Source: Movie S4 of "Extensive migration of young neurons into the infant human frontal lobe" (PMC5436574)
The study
The authors examine postmortem human brains from birth onwards, using histology, electron microscopy, MRI and slice culture, to study cells around the lateral ventricles and in the frontal lobe after birth.

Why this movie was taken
Fixed tissue cannot show what living cells do, so neonatal tissue with a short postmortem interval was sliced, infected with an adenovirus carrying GFP and filmed by time-lapse confocal microscopy. This is a coronal slice from a brain at birth, imaged at the dorsolateral edge of the lateral ventricle, in a cell-dense region the authors call the Arc. Green is GFP in infected cells; it marks infection, not a cell type. A small white asterisk marks the cell of interest. There is one small image panel on a black background. The 50 µm bar inside the panel is the one to use; the 3.00e4 µm bar at lower left does not apply to it. The movie spans 24 h in 34 frames (about 43 min apart if evenly spaced); no clock is printed. The captions of Movies S3 and S4 describe the same preparation, region and duration.

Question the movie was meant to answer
How do labelled cells in this region, especially the marked one, behave over time in shape and position?

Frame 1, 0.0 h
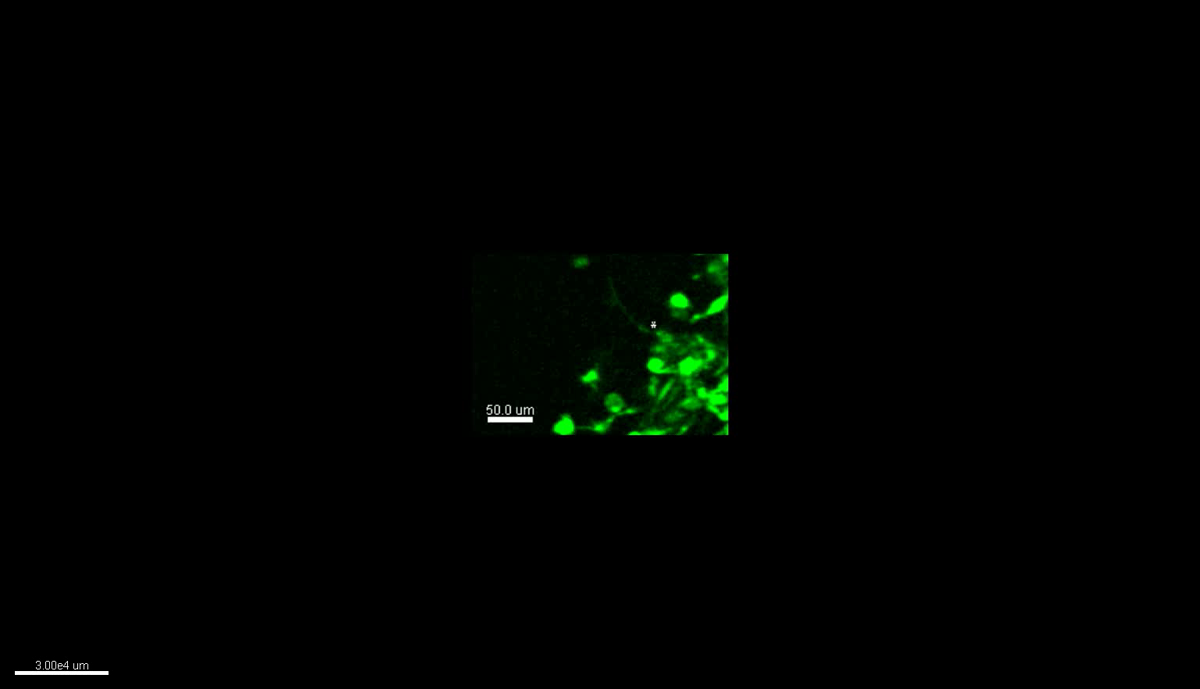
Slices of newborn human brain keep alive the Arc, a dense population of cells along the dorsolateral edge of the lateral ventricle. The histology in this study identifies many Arc cells as young, doublecortin-positive neurons heading for the frontal lobe. In other mammals, such neurons migrate by extending a leading process that explores the tissue, then moving the nucleus and soma forward, mainly by actomyosin contraction behind the nucleus with some microtubule pulling, so they advance in steps (PMC4396449). Glia, vessels and progenitors share this region, and adenoviral GFP fills whichever cells were infected, so shape and behaviour must suggest identity here.

At the start, labelled cells crowd together on one side, with elongated bodies packed among rounder ones, while only scattered cells occupy the neighbouring tissue. That sparseness may reflect patchy infection rather than few cells. Beside the asterisk, at the cluster's edge, a thin, faint process reaches roughly 70 µm into the sparsely labelled tissue. A slim, brighter swelling at its base may be the soma, although no nucleus is resolved, and a faint stub about halfway along may be a young side branch. It could be a leading process, but an axon or glial fibre would look similar. The brightest round cells may be strongly expressing or stressed by slicing. Filming now tests whether the marked cell translocates its soma or merely remodels its processes.

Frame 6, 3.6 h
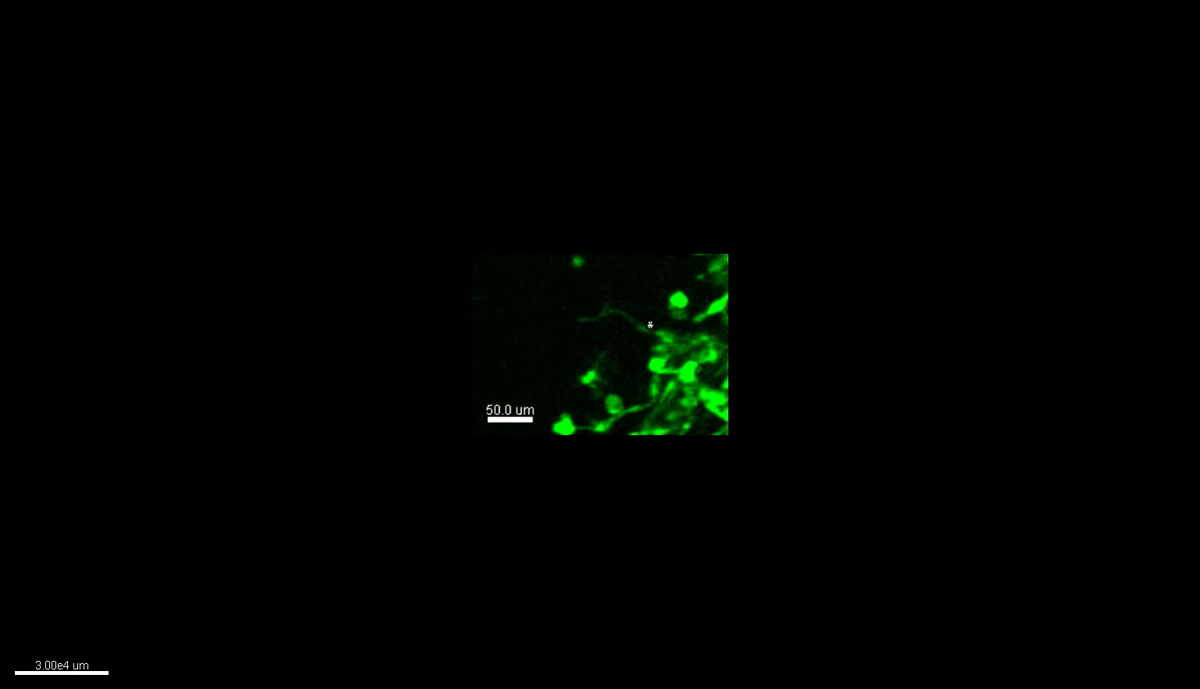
The marked cell steers by swapping the end of its process while its base stays at the cluster's edge. The distal stretch that first pointed straight outward is gone within the first 45 minutes, and from the point where the faint stub stood a branch now turns sharply aside. Its tip grows unevenly: it gains roughly 15 µm by 2.2 h, slips back slightly, then lengthens by almost 20 µm between 2.9 and 3.6 h. The cell does not stop sampling other directions: the bend is smooth at 2.2 h, but a new spur roughly 10 µm tall sprouts there from about 2.9 h.

In migrating interneurons of other mammals, direction changes this way: one branch of the leading process is retracted, while another, raised by actin and entered by microtubules, is stabilised and sets the new heading (PMC4396449). That is probably happening here, and such remodelling makes a static glial fibre less likely, although a growing axon could also do this. The brighter swelling at the base has not moved, so no soma has advanced into the process.

Nearby, the process of an elongated cell below thickens to meet the cluster, while the bright round cells barely move. The slice is therefore alive, but motility differs from cell to cell.

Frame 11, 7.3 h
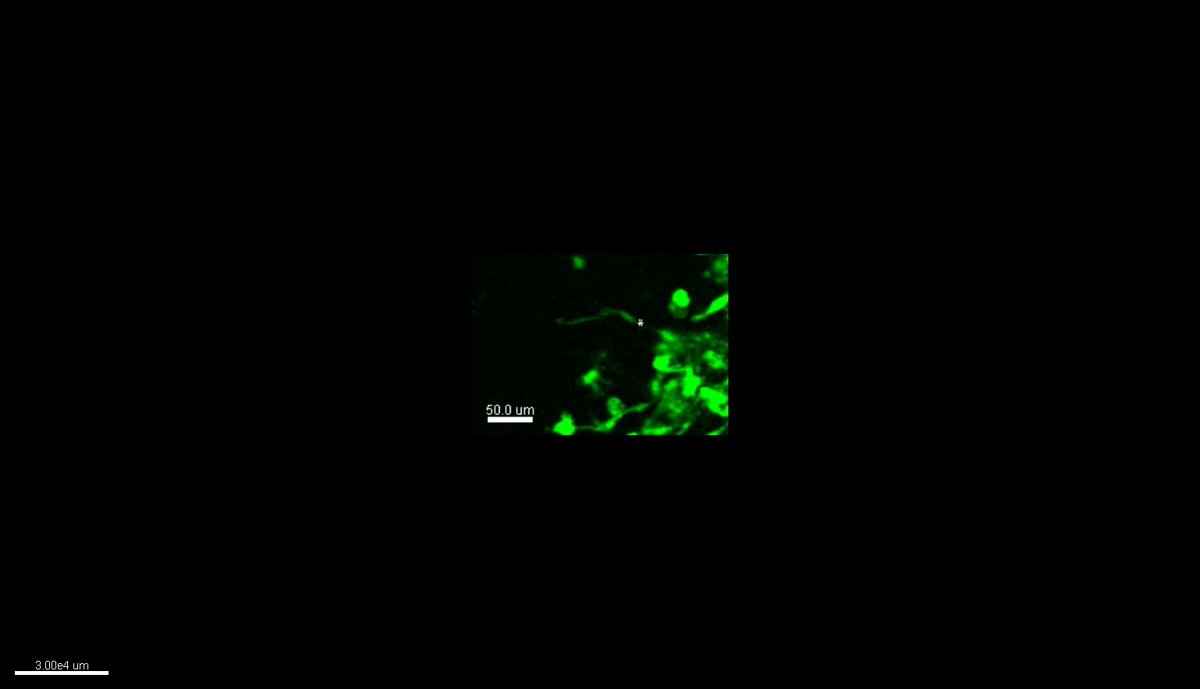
The marked cell now takes its first step: its front grows, then its probable soma jumps forward. The tip extends about 25 µm along the new heading, and the bright swelling near the cluster stays in place until about 5.1 h, by which time the process ahead of it has reached some 90 µm. The swelling then advances roughly 15 µm within one frame interval and a further 5 µm by 7.3 h, reaching the stretch behind the bend, which becomes thicker and brighter as it arrives. That movement identifies the swelling as the probable soma, although no nucleus is resolved. The spur at the bend shrinks to almost nothing, which fits the cell committing to one branch.

This front-first, soma-later order matches the stepwise migration of young neurons in other mammals, where actomyosin contraction behind the nucleus drives the jump; mouse interneurons in culture move about 15 µm per jump (PMC7642122). An axon growing from an anchored soma now looks less likely. By 7.3 h a thin, faint thread still joins the rear to the cluster, so the cell probably leaves a trailing process behind, although the thread could belong to a neighbour. Neighbouring round cells barely move, so slice drift does not explain the advance.

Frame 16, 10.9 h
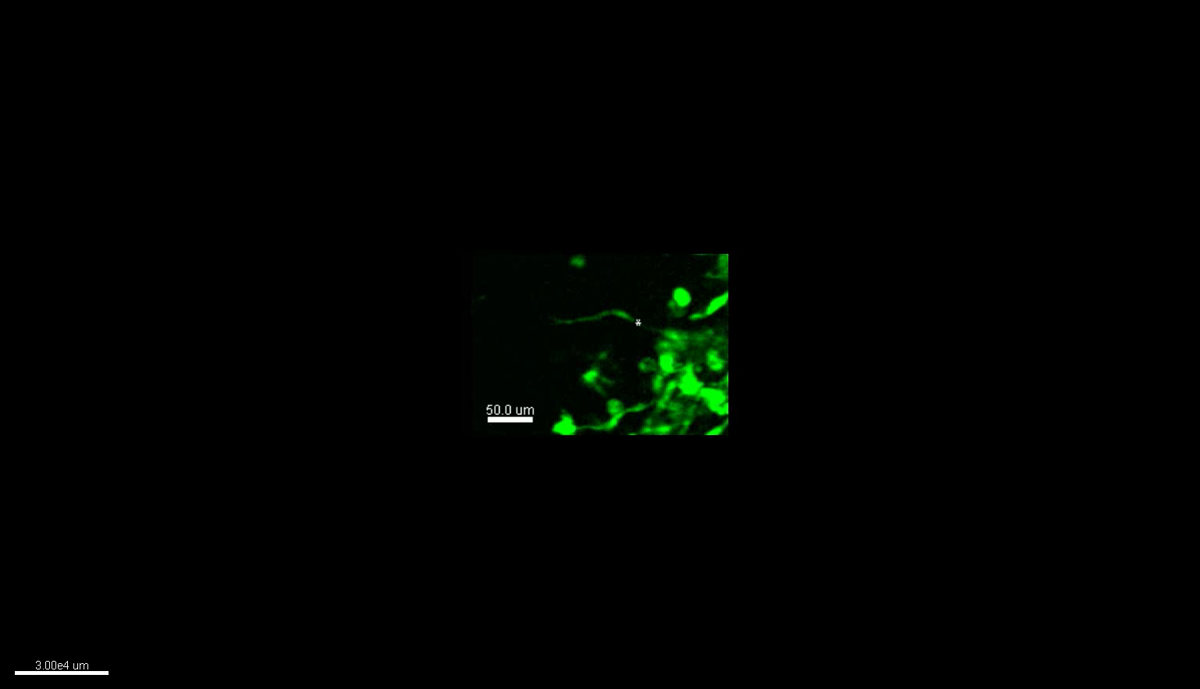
The marked cell finishes its step and then pauses: its leading process gains only about 5–8 µm, mostly before 9 h, and its soma creeps a few micrometres and is nearly still after 8 h. The cell uses the pause to remodel. The last corner of its spur is absorbed, its kink relaxes into a smooth curve, and the stretch behind the bend becomes a brighter, more compact spindle, the probable soma. Tension from actomyosin could straighten the cell this way. Migrating interneurons elsewhere also rest between nuclear jumps, but in cultured mouse interneurons typically for about half an hour (PMC7642122), so this rest of nearly three hours is long; age, species or the condition of the slice could explain it.

The faint thread still joins the rear to the cluster, which supports a thinned trailing process, although it could belong to a neighbour and an axon is not excluded.

At the cluster's edge, a bright cell becomes rounder and shifts inward by several micrometres. From about 9.5 h, a dimmer, rounded body emerges beside it and looks ring-like by 10.9 h. It could be a large bleb, a broad protrusion or another cell entering focus.

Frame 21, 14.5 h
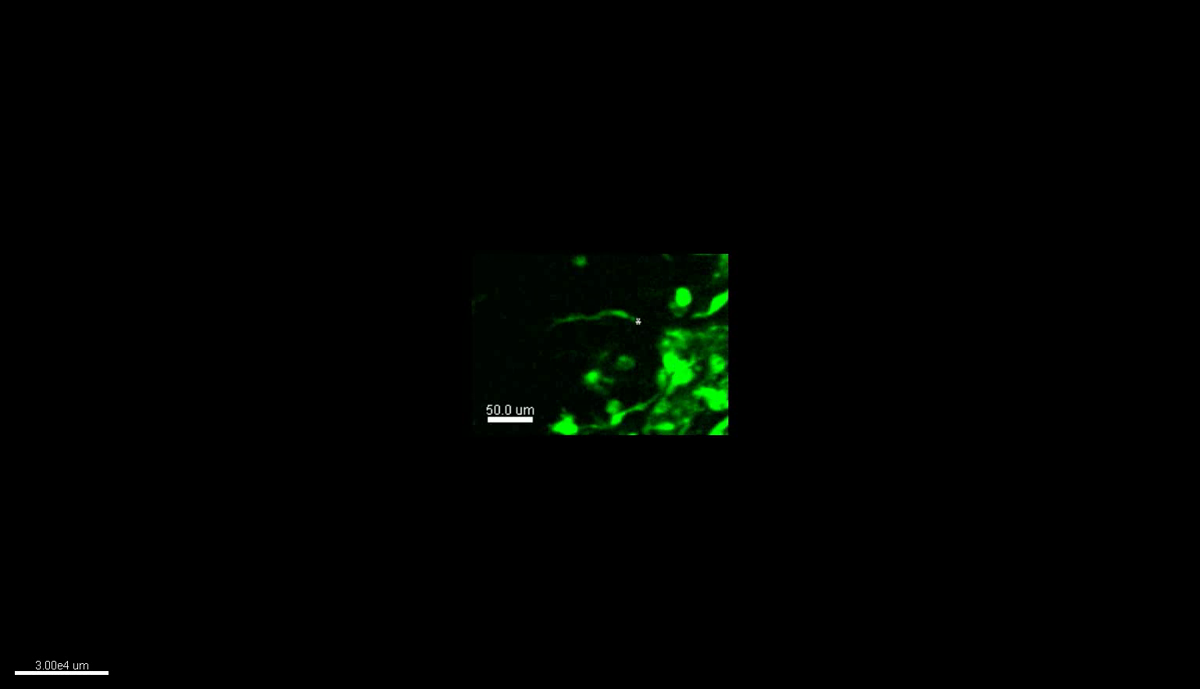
The ring-like body beside the cluster proves to be a separate cell, so the bleb idea looks unlikely. It pulls free and travels roughly 25 µm into the sparsely labelled tissue, mostly between 11.6 and 13.8 h, then nearly stops. It stretches into a pointed, spindle-like shape while moving and rounds up as it halts, which fits a burst of soma translocation, probably powered by actomyosin contraction at the rear. During the same hours a very faint process becomes visible ahead of it, in line with its path, and extends at least 50 µm farther into the sparse tissue. It could be the moving cell's leading process, which would favour a young neuron, but a fuzzy patch between them hides any join, so a neighbour's process, a microglial cell or a glial progenitor are not excluded.

The marked cell remains in its pause: its tip flickers without net growth and its spindle barely moves. The thread to the cluster persists until 13.8 h but is not visible at 14.5 h. It may have retracted or broken, but the faint process ahead of the other cell also dims while the marked cell's process brightens abruptly in that frame, so a focal change is likely.

Inside the cluster, bright bodies shift by roughly 10 µm and come to overlap, so cells there also rearrange.

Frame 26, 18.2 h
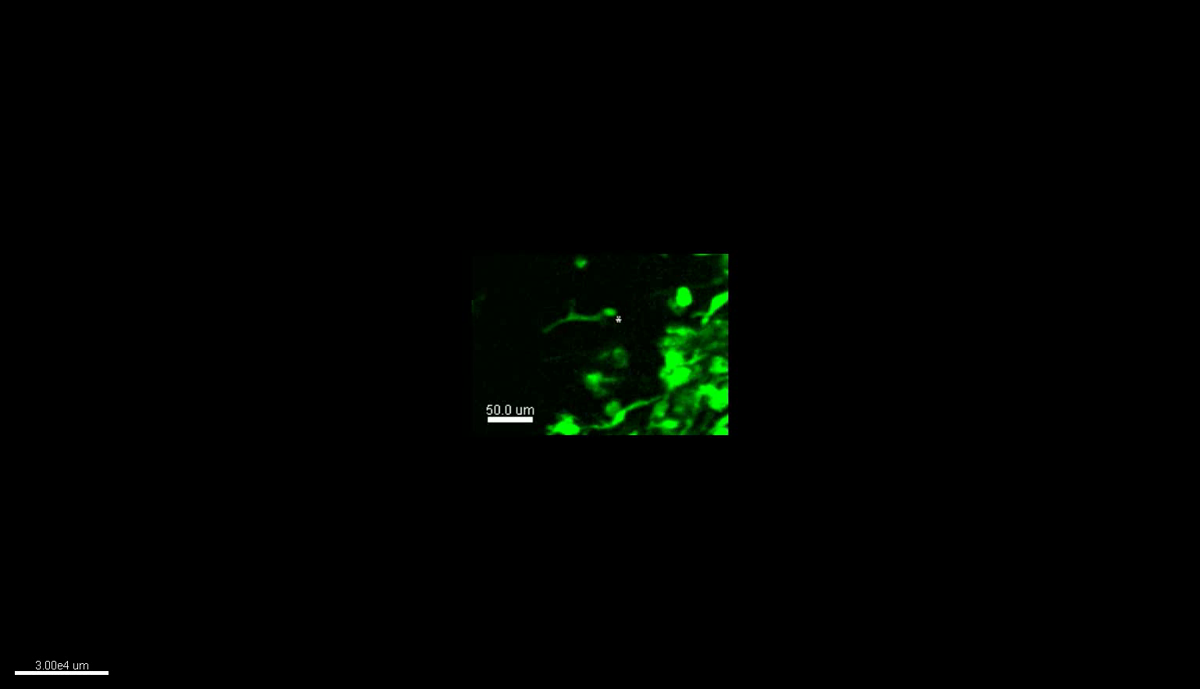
The marked cell takes another step, and this time its rear moves further than its front. The thin tail behind the bright spindle is drawn in from about 15.3 h, bringing the rear forward by roughly 20 µm. The spindle itself advances about 12 µm, mostly from 16.0 h, and shortens into a compact oval at the back of the cell. That shape strengthens its identification as the soma, probably pushed by actomyosin contraction behind a nucleus that is still unresolved. The lost thread to the cluster does not return, so it probably did retract.

The front resumes exploring: the tip gains some 7–11 µm and curves to a new heading, while a side branch sprouts mid-process at about 16 h and lengthens to roughly 10 µm. In migrating interneurons elsewhere, such branches offer alternative directions; here neither has yet been withdrawn. A leading process that branches ahead of a moving soma makes an anchored axon unlikely.

The cell that left the cluster creeps less than 10 µm and broadens into an oval without clearly dimming. The faint process ahead of it, hard to see from 14.5 to 16.7 h, is traceable again by 18.2 h along the same course, so it probably persisted and only left focus.

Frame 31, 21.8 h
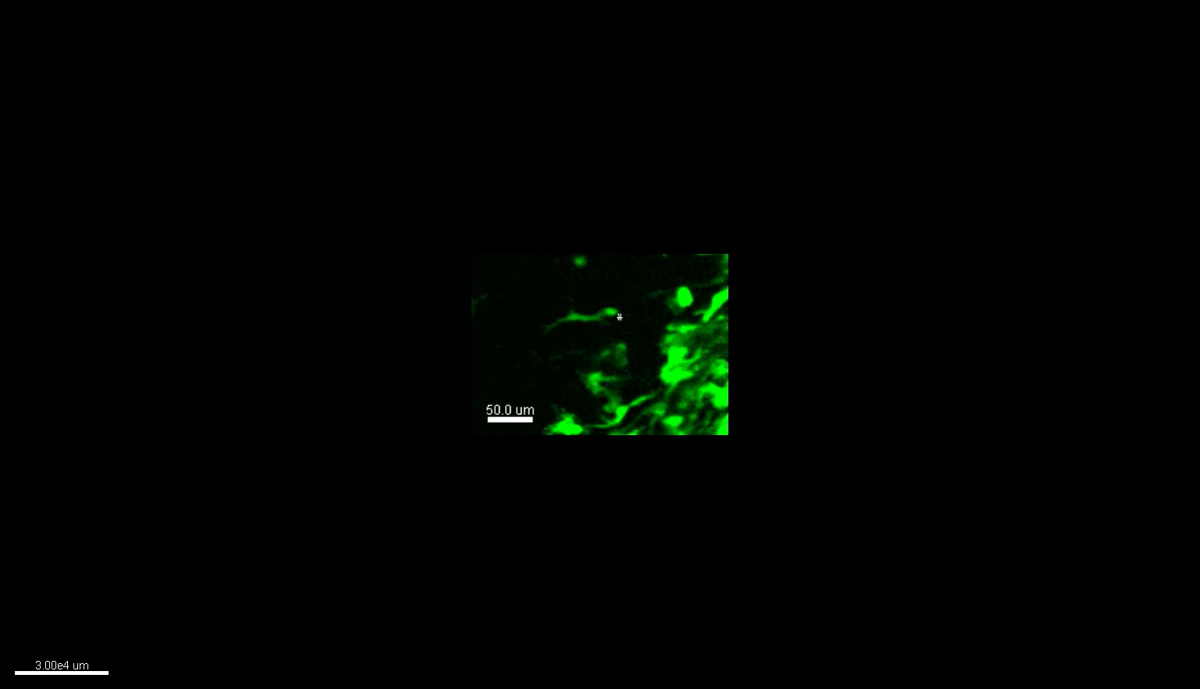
The marked cell pauses again and uses the time to test its two branches, and the side branch loses. The side branch stands roughly 10 µm tall until about 20.4 h, then shrinks to a low stub by 21.8 h. The main tip thins and pulls back about 14 µm by 20.4 h, then regrows as a finer thread to nearly its former reach, so the cell ends with almost no net gain. The compact soma holds its place at the rear. This repeats the branch selection seen at the first turn: actin probably drives the probing, and the branch with weaker adhesion or microtubule support probably collapses. Loss of GFP-filled tips from the focal plane could exaggerate the thinning, but the two branches change at different times.

The cell that left the cluster stays parked, so its earlier run looks like a single burst, but a long, faint process remains visible ahead of it in every frame. If it belongs to that cell, the cell keeps its front extended while its soma rests, much as the marked cell does. Below, a bright cell with several short processes spreads toward the elongated cell, and a faint bridge between them is clearest at 21.8 h, perhaps a new process or merely overlap in depth.

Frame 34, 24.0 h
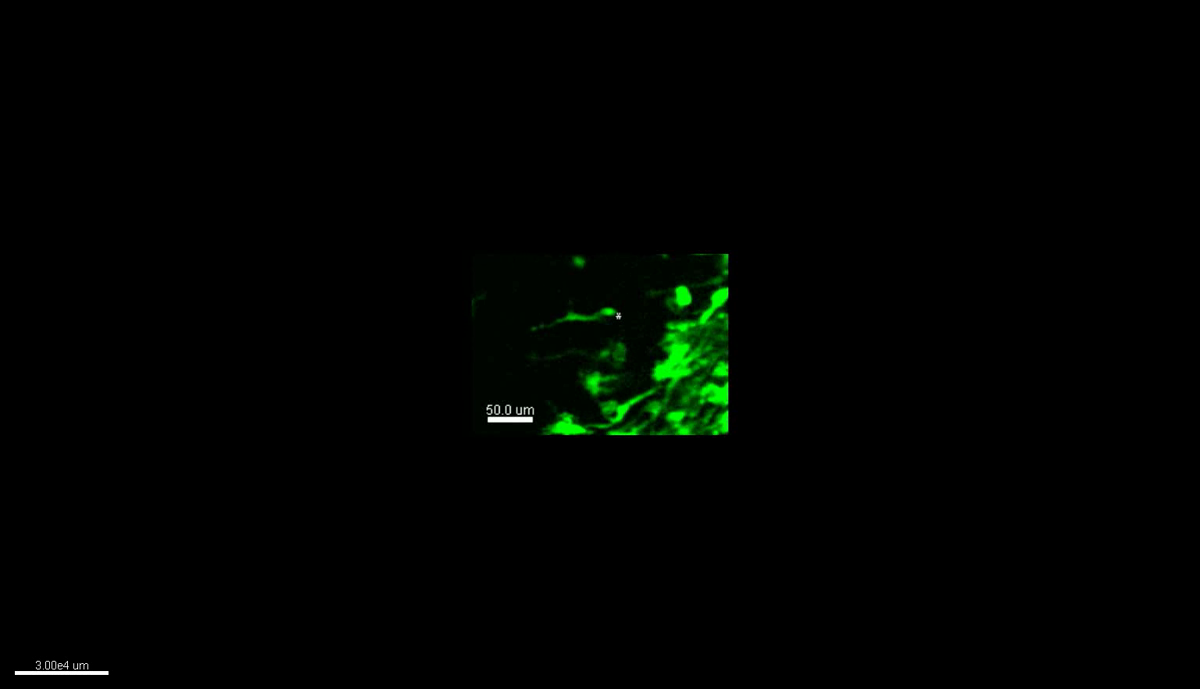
The marked cell resumes exploring while its soma rests, so the film ends with the cell extending its front before any new step of the rear. Its leading tip gains about 12–15 µm, nearly all by 22.5 h, then holds as a fine thread with a small terminal swelling, perhaps a growth cone. The process ahead of the soma is again about 90 µm long, as it was just before the first jump. The soma stays put and the losing side branch remains a stub. Over 24 h, the cell has retracted its tail and moved its soma in steps, as a young migrating neuron would, although GFP cannot confirm its identity.

The faint process ahead of the cell that left the cluster becomes clearer, very roughly 75–85 µm long and nearly parallel to the marked cell. Most of this gain comes in the last frame, when the whole field brightens, so it shows little certain growth. The process and the parked soma lie in line, so a second migrating neuron may share this heading. The bridge noted earlier fades by 23.3 h, so it was no lasting connection. A bright body at the cluster's edge spreads outward by almost 10 µm.

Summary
The Arc cells stay alive and motile in this slice of newborn human brain, and the marked cell moves as young neurons do in other mammals: its front explores, then its soma follows. By 3.6 h it has withdrawn the first end of its process and turned aside by growing a branch. Once that process reaches about 90 µm, its probable soma jumps roughly 15 µm between 5.1 and 5.8 h and creeps on until about 8 h, still joined to the cluster by a thin thread. It pauses until about 15 h while the soma condenses into a spindle. From about 15.3 to 18.2 h it draws in its tail by roughly 20 µm, and the soma advances about 12 µm to become a compact oval at the back. It then rests its soma, having sprouted a side branch at about 16 h that it largely withdraws by 21.8 h, and extends its tip again by 22.5 h. Actin and microtubules probably select the branches and actomyosin probably drives the soma, but GFP shows neither. Another cell leaves the cluster in one burst (11.6–13.8 h) with a faint process in line ahead of it, while most bright round cells barely travel.

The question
The movie answers this clearly for the marked cell's shape and position, but only partly for the region, because few infected cells can be followed. The cell keeps a long leading process, changes its heading, branches and prunes. Its probable soma and rear each move roughly 40 µm in 24 h, in two steps separated by hours of rest. The 0.0 and 7.3 h frames show the turn and first step, 14.5 and 18.2 h show tail retraction and the compact soma, and 24.0 h shows renewed growth ahead of a resting soma. No nucleus is resolved, so the soma is inferred from a bright swelling that can be followed throughout. Identity, destination and force mechanism remain unanswered.

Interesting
First, the soma jumped when the process ahead of it had reached about 90 µm, which shortened it to about 75 µm; the second step began at about 80–85 µm. The process shrank to about 65 µm at 20.4 h during a pause and ended near 90 µm again. Long extension may favour a jump, so a third step might have been near. Confidence is low with two steps and thin tips that can leave focus. Volumetric imaging with nuclear and centrosome labels, with and without myosin inhibition, would test this.

Second, the rests last many hours, whereas mouse interneurons in culture pause about half an hour between jumps of about 15 µm (PMC7642122). Human Arc neurons may be slower, or the postmortem slice may slow them; frames 43 minutes apart would also blur fast jumps together. Confidence is moderate that the marked cell is slow and low for the reason. Faster imaging of several cells and donors would test it.

Third, the cell that ran in a burst has a faint process in line ahead of it during the run and again to the end, almost parallel to the marked cell's. This suggests two neurons following a shared guide such as a vessel, fibre or attractant gradient. Confidence is low, because the join between soma and process is hidden. Vessel and glial labelling, doublecortin staining and headings of many cells would test it.

